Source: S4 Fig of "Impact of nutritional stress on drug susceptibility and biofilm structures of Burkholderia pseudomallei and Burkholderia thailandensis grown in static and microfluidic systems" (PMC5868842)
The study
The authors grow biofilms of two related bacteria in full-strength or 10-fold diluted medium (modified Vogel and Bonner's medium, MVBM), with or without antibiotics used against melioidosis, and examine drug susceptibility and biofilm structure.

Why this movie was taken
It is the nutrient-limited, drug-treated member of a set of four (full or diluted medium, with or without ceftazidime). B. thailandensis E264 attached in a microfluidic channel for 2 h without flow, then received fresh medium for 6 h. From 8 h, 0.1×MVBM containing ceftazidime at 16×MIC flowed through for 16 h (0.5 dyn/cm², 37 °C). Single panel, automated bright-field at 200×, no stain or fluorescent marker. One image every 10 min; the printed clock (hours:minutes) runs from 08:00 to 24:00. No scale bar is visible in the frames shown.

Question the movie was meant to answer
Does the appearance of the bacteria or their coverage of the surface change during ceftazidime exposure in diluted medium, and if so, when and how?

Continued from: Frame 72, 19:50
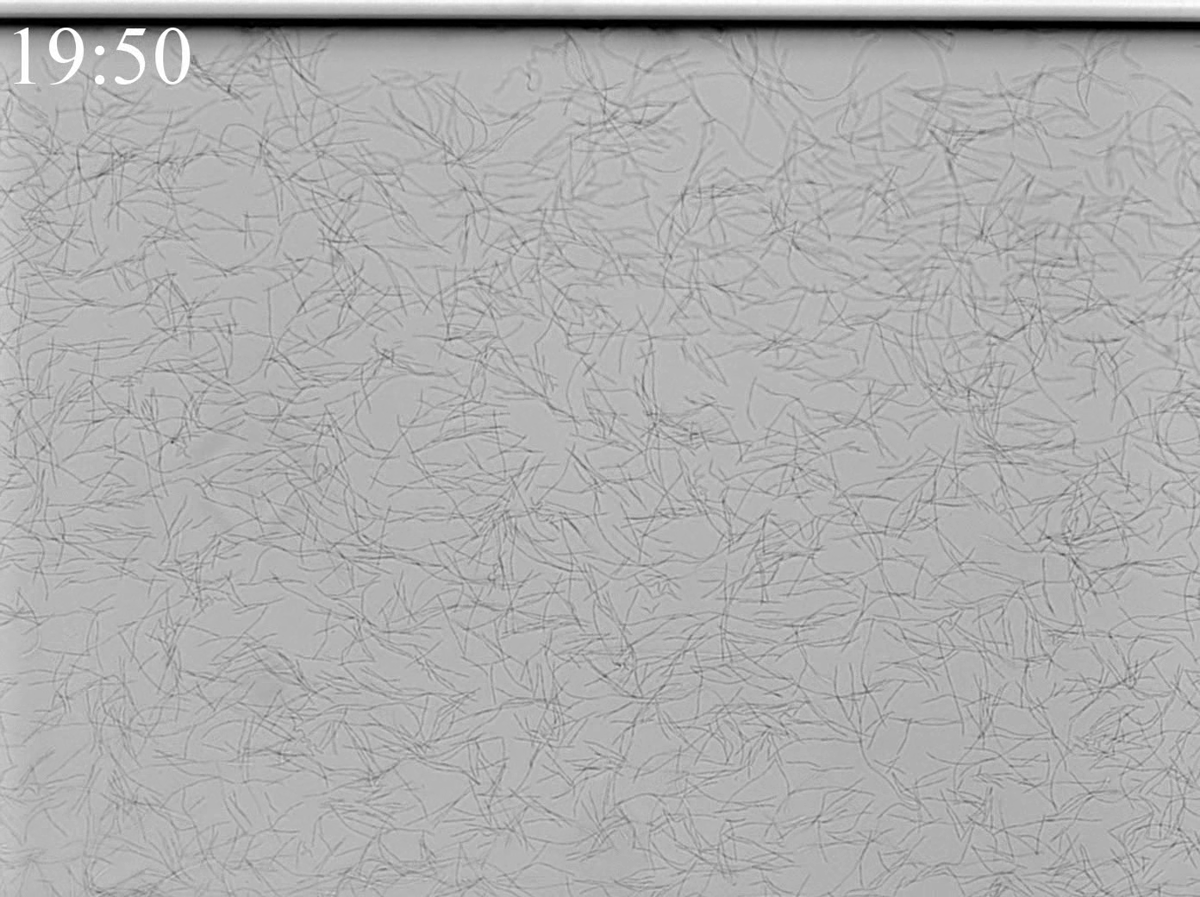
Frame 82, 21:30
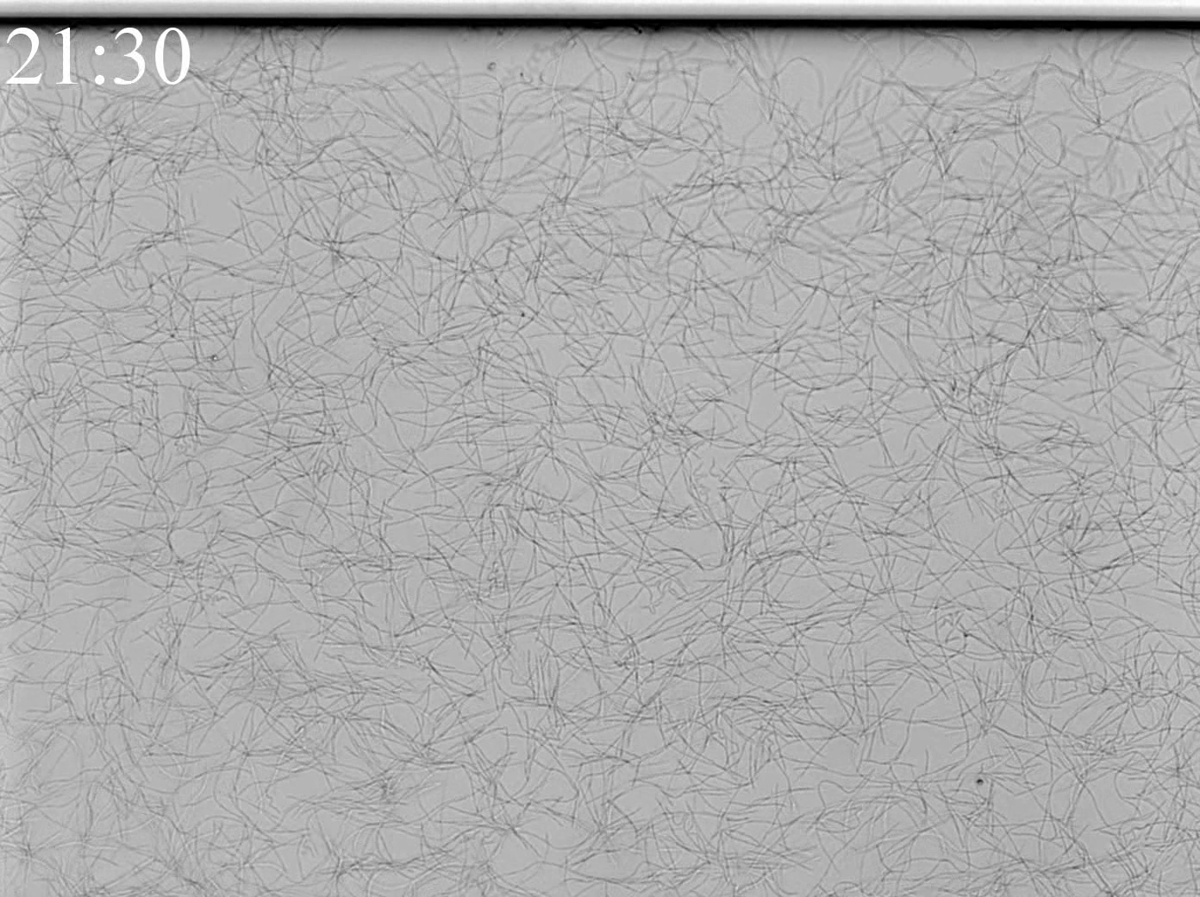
The filaments are still growing thirteen and a half hours into ceftazidime, but the first possible signs of local wall failure now appear. One well-isolated filament lengthens by about a quarter between 20:10 and 21:30, somewhat more slowly in the last forty minutes. Most cells bend into sinuous arcs and cross, and the mesh spans nearly the whole surface, with bare gaps remaining. Many stay anchored while their free parts shift across neighbours, so growth against crowded contacts probably buckles them; as they curve, fewer lie along the channel.

A few small, round, sharply outlined bodies now lie on or beside filaments. One, at mid-distance from the side wall, is visible from 20:50 to 21:10 and is no longer distinct at 21:20. Another, far from the wall, appears at 21:20 and is still there at 21:30. Each could be a bulge where weakened wall yields to turgor, a rounded cell or remnant after lysis, or debris caught by the mesh, and such short stays favour loose material in at least some cases. Some filaments look pale or even brighter than the background, which is best explained by lifting out of focus and is not evidence of death. Any wall failure is still rare, and I see no widespread loss of cells.

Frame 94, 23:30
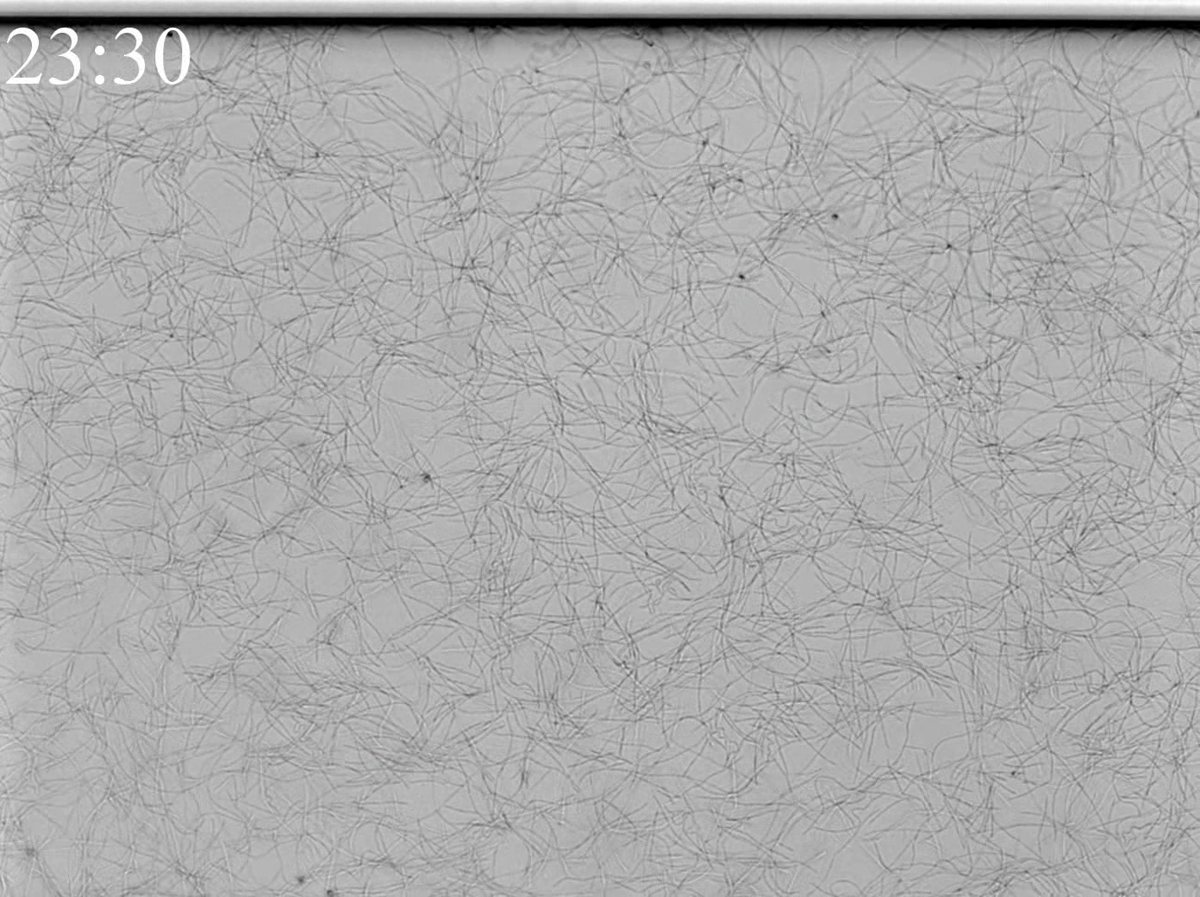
Filament growth is now slowing, and local disturbance becomes more common within a mesh that largely stays attached. Well away from the side wall, one isolated filament gains about a sixth of its length by 22:10 but less than a tenth afterwards. Coverage stops rising near 21:40 and slips slightly, so the plateau reflects slower growth, with perhaps some loss. Scarce nutrients or accumulating wall damage could slow the cells.

Round, compact bodies are more numerous than at 21:30, roughly a dozen at a time. Far from the side wall, one small tangle darkens from about 21:50, is most conspicuous near 22:30, and has largely dispersed by 23:10. A filament bridging a bare gap is intact at 21:40 and no longer spans it at 21:50, with a diffuse dark body beside its former path. Both would fit PBP3-blocked filaments failing and remnants washing away. Tangled loose cells, trapped debris or a filament simply pulled free could look the same, and ten minutes between images is too coarse to catch a burst.

Many filaments look pale or brighter than the background because parts have lifted out of focus, which also lowers apparent coverage. Pallor therefore does not show lost cytoplasm.

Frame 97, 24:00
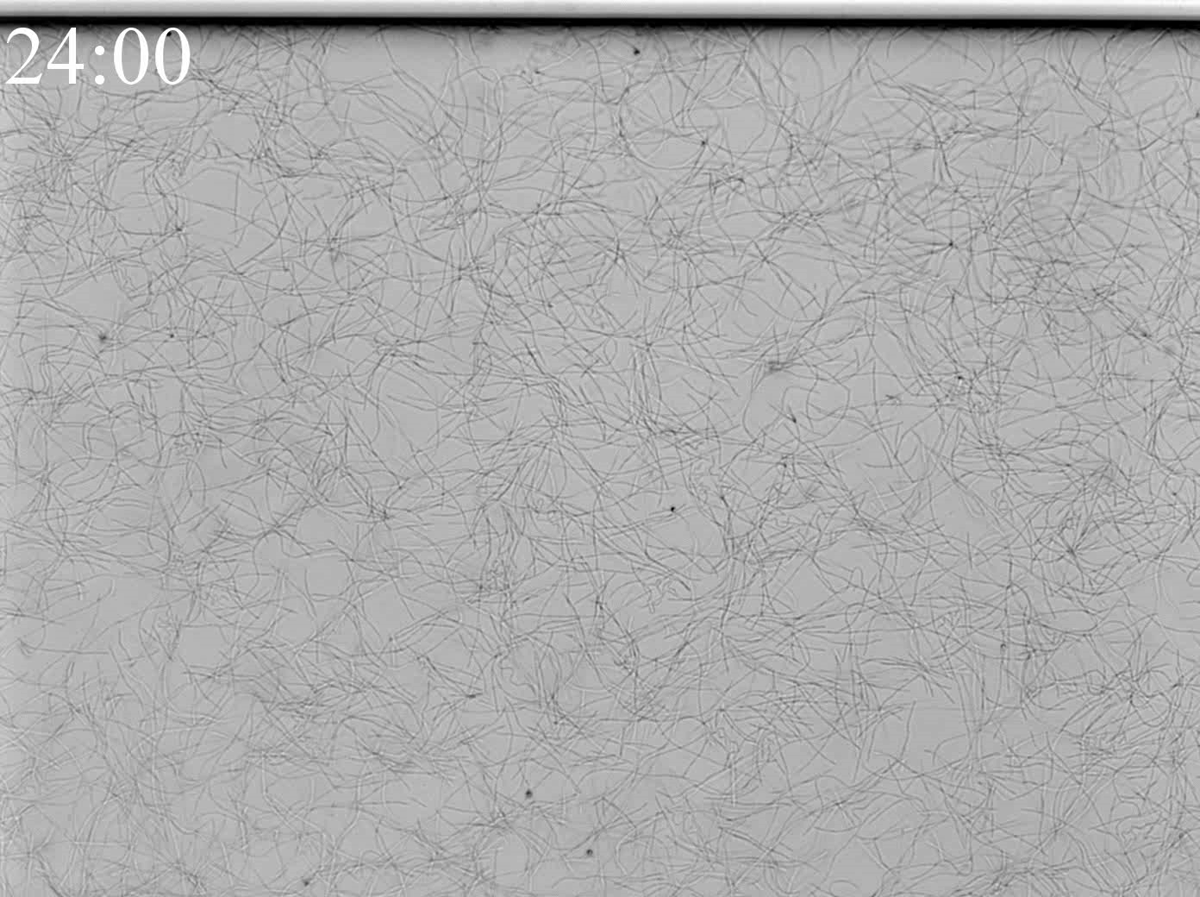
The filament mesh persists to the end of the sixteen-hour exposure, with no visible burst of lysis or detachment. Most filaments and crossings keep their places over this half hour, some free parts shift, and coverage does not measurably change. The interval is too short to tell slow growth from arrest.

The dark bodies turn over without accumulating. Several conspicuous at 23:30 are gone within ten minutes, others appear elsewhere, and some stay put at crossings. Many are therefore probably loose cells, lysis remnants or debris caught briefly by the mesh, and their source could lie upstream; the lasting ones may be overlapping filaments or local damage.

Across the movie, scattered short rods in dilute medium with ceftazidime first lengthened and still multiplied, then became long, curved, interlaced filaments, so the later rise in coverage came mainly from elongation. This fits septation blocked at PBP3 while side-wall synthesis continued. Whether the filaments remain viable, or could divide once the drug is removed, needs a regrowth or viability test.

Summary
*B. thailandensis* grows by inserting new peptidoglycan along its side wall and divides by building a septum. Ceftazidime acylates the enzymes that crosslink this wall, and in *B. pseudomallei* its main target is the septal enzyme PBP3 [PMC3712167].

At 08:00 the population is scattered short rods, many in pairs. Until about 13:30 coverage and the number of rods that can be told apart rise together. Some rods visibly separate and loose rods settle, while some isolated cells already lengthen without dividing. By 15:50 elongation clearly outpaces separation, and from then to 17:50 cell number barely changes while length keeps rising. One isolated filament doubles in length about every three hours between 12:00 and 18:50. By 21:30 long, curved filaments cross in a mesh spanning nearly the whole surface, probably bent by growth against neighbours and attachment points. Growth then slows and coverage levels off to 24:00, while compact dark bodies become more frequent but do not accumulate.

This sequence fits blocked septation with continuing side-wall synthesis. No widespread bulging, lysis or detachment is visible. Filament length shows past growth, not present viability.

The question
Yes: both appearance and coverage change. Short rods (08:00) become longer rods (13:30), early filaments (15:50) and a curved mesh (21:30). Cell-covered area rises about fivefold, early on by growth, division and some settling, later mainly by elongation. It peaks near 21:40 and slips by about a twentieth by 24:00, partly because filaments lift out of focus. Ceftazidime at 16×MIC therefore does not clear the surface within 16 h.

The companion movies help with cause. Untreated cells in the same diluted medium stay short and multiply throughout, so nutrient stress alone does not make these filaments. Treated cells in full-strength medium also filament without clearing, and are plainly filamentous by 12:00, so richer medium probably hastens the change. Starting cell density differs between the movies, so rates are not strictly comparable. Killing, matrix and biofilm thickness cannot be judged.

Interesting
1. Filamentation becomes obvious only after about six to eight hours, and cells still multiply for much of that time. Slower growth in dilute medium probably contributes, since filaments appear sooner in full-strength medium; delayed drug delivery or completion of existing septa could add to it. I am confident of the lag, less so of its cause. Single-cell lineage tracking with a dye front marking drug arrival, and an FtsZ or fluorescent D-amino acid label, would show when septation stops.

2. Expansion stalls after about 21:30, and one isolated filament followed across the plateau slows too, so this is not only crowding or focus. Nutrient depletion by the larger biomass or accumulating wall damage could be responsible. I am fairly sure of the slowing and unsure of the cause. Propidium iodide with a membrane-potential dye, followed by drug-free regrowth, would separate dead, arrested and recoverable filaments.

3. Filaments stay anchored under flow while their free parts bend and shift. Cells turn increasingly parallel to the channel until about 17:00 to 19:00, then lose that alignment as they curl. Retention could leave a reservoir for regrowth if they survive. Retention is clear; polar adhesion, matrix and entanglement remain guesses. Stepped shear with matrix staining or adhesin mutants would distinguish them.

